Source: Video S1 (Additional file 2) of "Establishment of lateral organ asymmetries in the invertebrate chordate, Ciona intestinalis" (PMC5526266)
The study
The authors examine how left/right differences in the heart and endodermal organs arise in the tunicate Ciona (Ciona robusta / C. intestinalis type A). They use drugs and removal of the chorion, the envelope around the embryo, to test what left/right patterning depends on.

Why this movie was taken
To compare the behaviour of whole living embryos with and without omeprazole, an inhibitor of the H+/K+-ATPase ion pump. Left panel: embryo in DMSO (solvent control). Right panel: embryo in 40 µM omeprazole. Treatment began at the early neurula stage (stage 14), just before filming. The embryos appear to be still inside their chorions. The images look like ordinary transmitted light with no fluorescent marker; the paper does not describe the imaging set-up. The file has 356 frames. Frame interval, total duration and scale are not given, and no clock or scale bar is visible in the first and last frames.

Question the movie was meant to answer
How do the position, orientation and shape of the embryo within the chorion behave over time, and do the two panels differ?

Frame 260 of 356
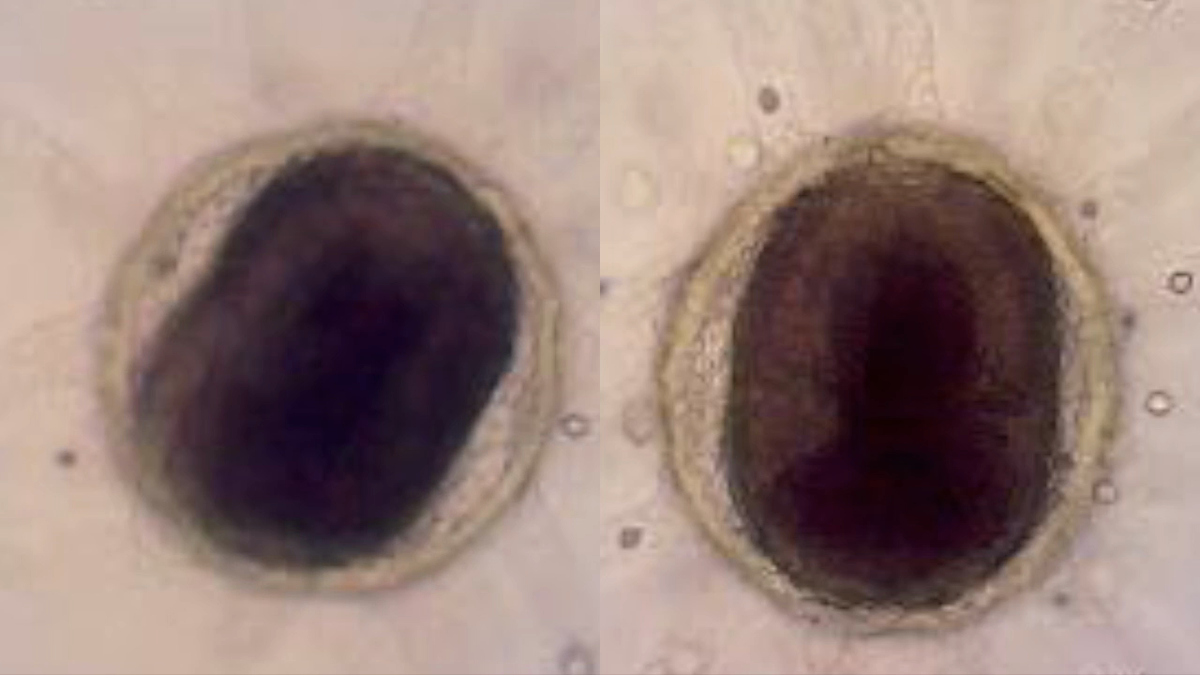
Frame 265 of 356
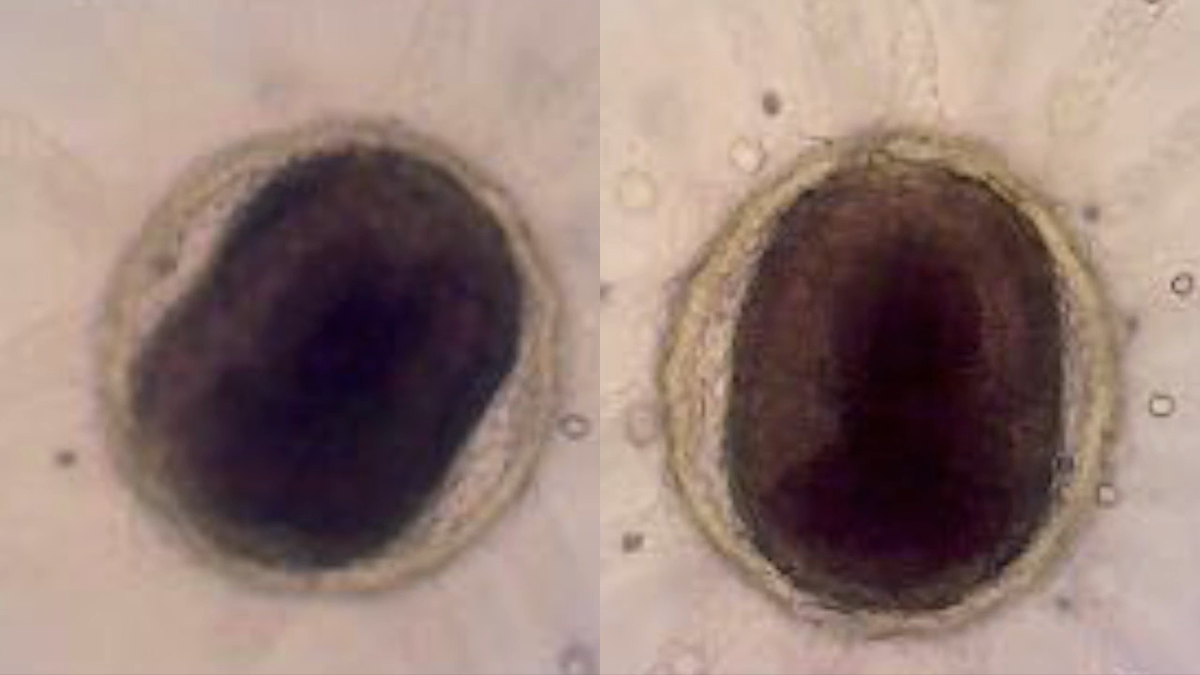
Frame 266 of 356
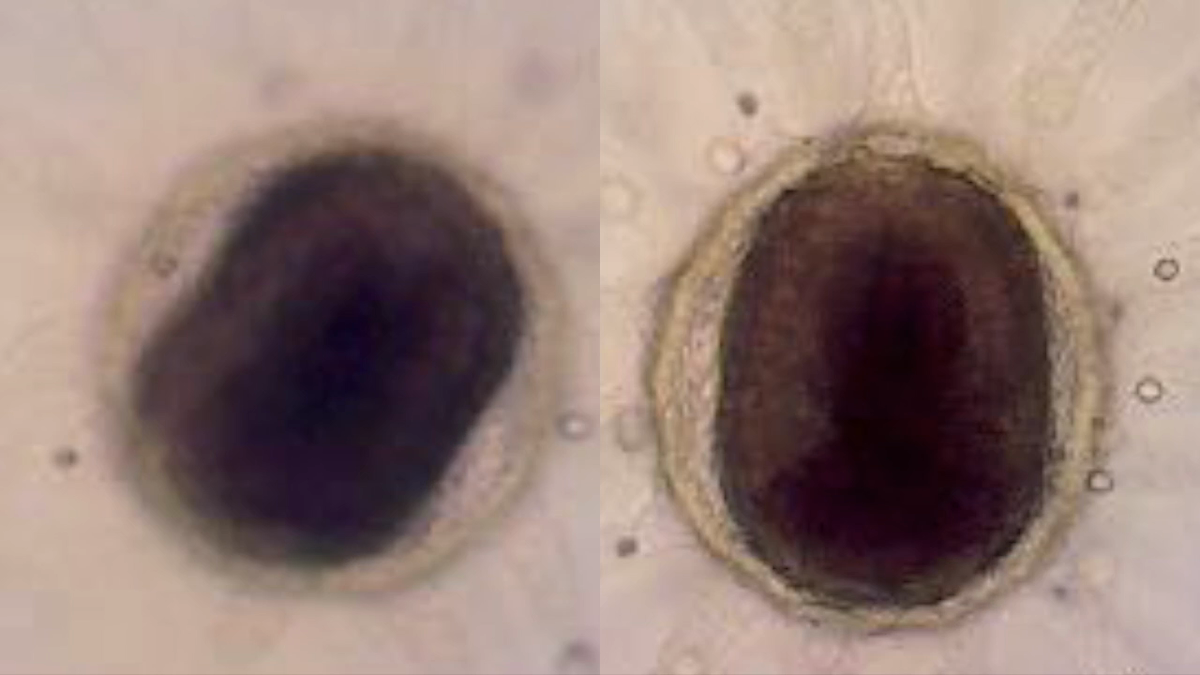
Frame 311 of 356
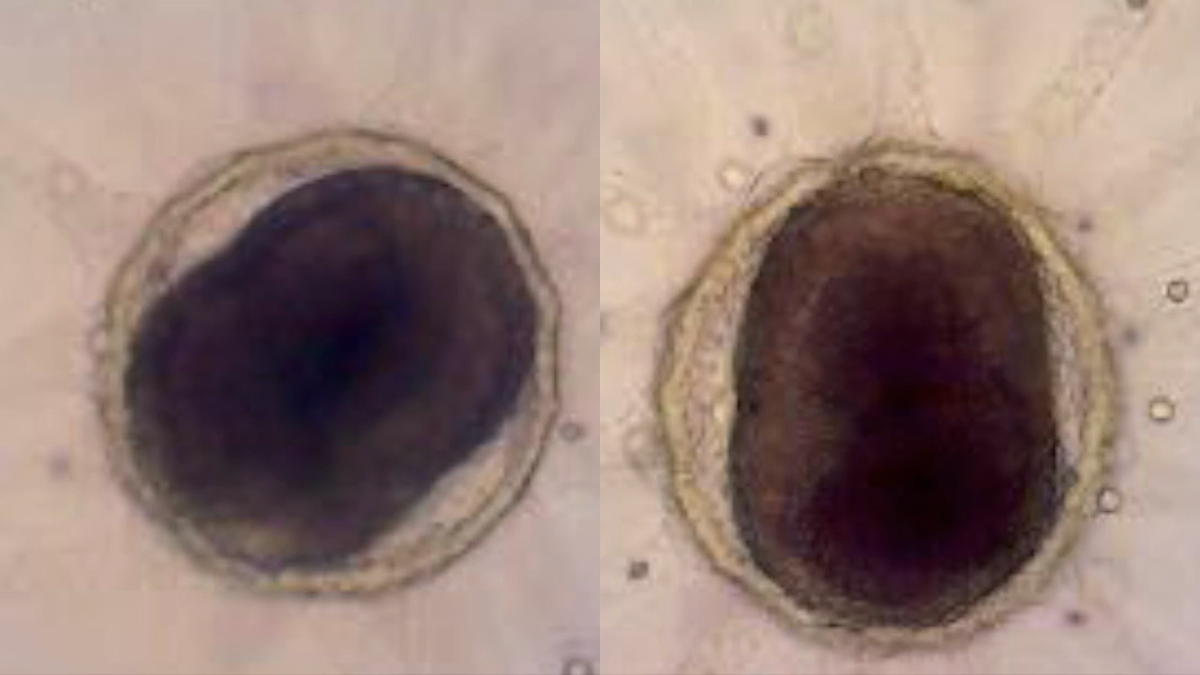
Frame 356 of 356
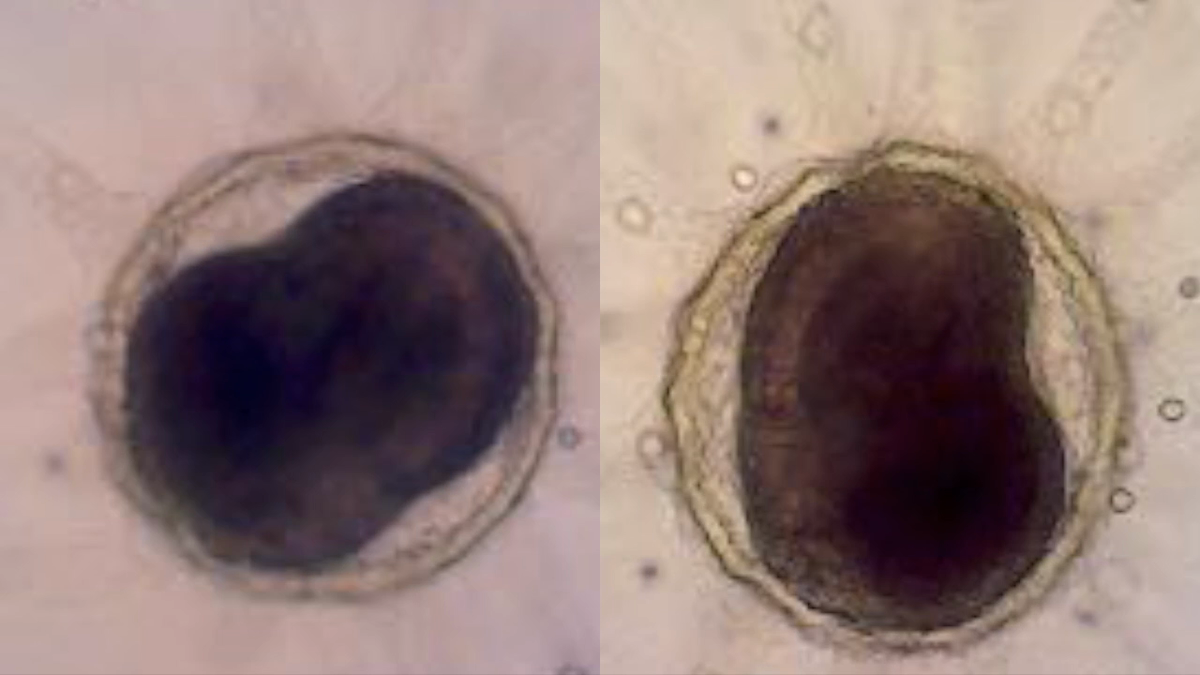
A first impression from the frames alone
The embryos end on opposite sides: the control appears to have its right side toward the viewer, the omeprazole embryo its left. Seen: with the dense ends taken as equivalent, the main concavities lie on opposite flanks at frame 356. Inference: if the dense end is trunk and the concavity ventral, the control's left side faces away from the viewer and the omeprazole embryo's left side faces the viewer. In an unmirrored view from above, the control would be left side down, the resting posture described in Halocynthia, and the omeprazole embryo would not. The notes recorded opposite sides and said left/right is unreadable; this is a conditional assignment that makes a testable prediction. Microscope geometry and tissue identity are unknown, and there is one embryo per condition.

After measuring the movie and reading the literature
Sea squirt embryos caught at different roll phases
In one film pair, the untreated sea squirt embryo and the drug-treated one end with opposite sides toward the viewer, but the untreated embryo is still rolling at the last frame, so this is not shown to be a final choice of side; the treated one seems to have begun only a slow, late roll in the same direction.

What cannot be tested comes first: there is one embryo per condition, no tissue marker, no clock, and no record of whether the image is mirrored or seen from above or below. Nothing here can show which side ciona embryos prefer, or what omeprazole does in general.

The two embryos do finish as near mirror images. With each axis upright, the control's hollow flank is image-left and the treated embryo's image-right. The treated image matches the mirrored control better than any in-plane rotation of the unmirrored one, and the test gives the right answer when each embryo is compared with itself.

The anatomy is plausible. A dense ball, most simply trunk endoderm, lies on the hollow side, and a pale band, most simply brain and nerve cord, on the other. On that inference the viewer sees the control's right side and the treated embryo's left, if the camera did not mirror.

The step to a resting posture fails. Surface markings in the control cross from image-left to image-right from about frame 170, and still cross in the last dozen frames. The last frame is a moment in an unfinished roll. The control passes through a pale-side-left profile and a second midline view before reaching its final profile.

The treated embryo is nearly still until about frame 170-190. Its texture then drifts the same way, several-fold slower per frame. At 290-314 all 15 of 15 patches drift right while the outline barely moves; in the still period only 5 of 15 do. It ends in a profile resembling one the control passed about a hundred frames earlier. Different progress along one roll is the simplest account.

Several measurements weaken this. The drift adds up to less than a quarter turn by my estimate, late frames match mirrored and unmirrored controls equally, and the speed across the body does not form a clean roll curve. After frame 326 the right edge moves inward, so tail shaping is real then, as the authors say. A splice at 259/260 and frozen frames 320-322 break the record.

Their statement that treated embryos show no sign of rotation may therefore be too strong for this embryo. Their cilia were shorter and less well placed but present, at a higher dose; any link is untested. The final sides are not reported in the passages and figures read, and the other movie opened cannot test them. Longer, timed filming of many embryos with a dorsal reporter would decide.

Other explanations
(a) First reader's reading: control settled left side down, drug embryo not. For: the geometry is right if the image is unmirrored and seen from above. Against: the control has not settled by frame 356; microscope undescribed. 10%; where it stops is unseen.
(b) Authors' reading: the treated movement is tail morphogenesis. For: timing overlaps; at 326-356 the right edge moves inward; flow falls short of a quarter turn. Against: slow rightward drift is already present at 193-240 (13/15 and 12/15 patches), before clear bending, and 15/15 at 290-314 with a nearly still outline. 25% that bending or internal tissue movement explains the treated profile with little true roll.
(c) Chance: unrelated starting positions or embryo variation. With 1 embryo each this cannot be excluded as the source of the drug difference; it overlaps with all readings.
(d) One or both panels mirrored in editing: 3-5%, untested; equal streak direction argues weakly against flipping one panel.
(e) Focus, splice or lighting artefact: under 2% for the opposite flanks, which show in outline and interior.

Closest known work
Nearest opened: PMC5526266 (source): same movie, rotation present against absent. Left over: the final opposite sides, the control still rolling at the end, and the slow same-direction drift in the one treated embryo.
PMC8276506 (opened, passages): chorion needed to early tailbud; proton pump inhibitors act like early dechorionation; no rotation or resting side in the passages read.
PMC8688927 (opened, passages): cites Nishide 2012, Yamada 2019 and Katsumoto 2013 on neurula rotation; reports none itself.
PMC7043131 (opened, no matching passage).
Nishide 2012, Tanaka 2019, Yamada 2019 and Katsumoto 2013 are the closest by title but were not read; the Halocynthia left-side-down posture stays an untested lead.

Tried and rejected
Lag-4 patch correlation understates fast roll, so its cumulative angles were dropped. Linear optical flow was also low; kymograph line fits preferred. The cross-profile test gave noisy narrow patches in the control and no clean roll curve in either embryo; only sign counts and edge stillness are used. Late treated image matching was ambiguous. Chorion registration failed once (control 140-200). Control roll angle not pinned down: flow suggests about 190°, the sequence of views up to 270°. Speeds are per frame; there is no clock, and panels may have been sampled differently.

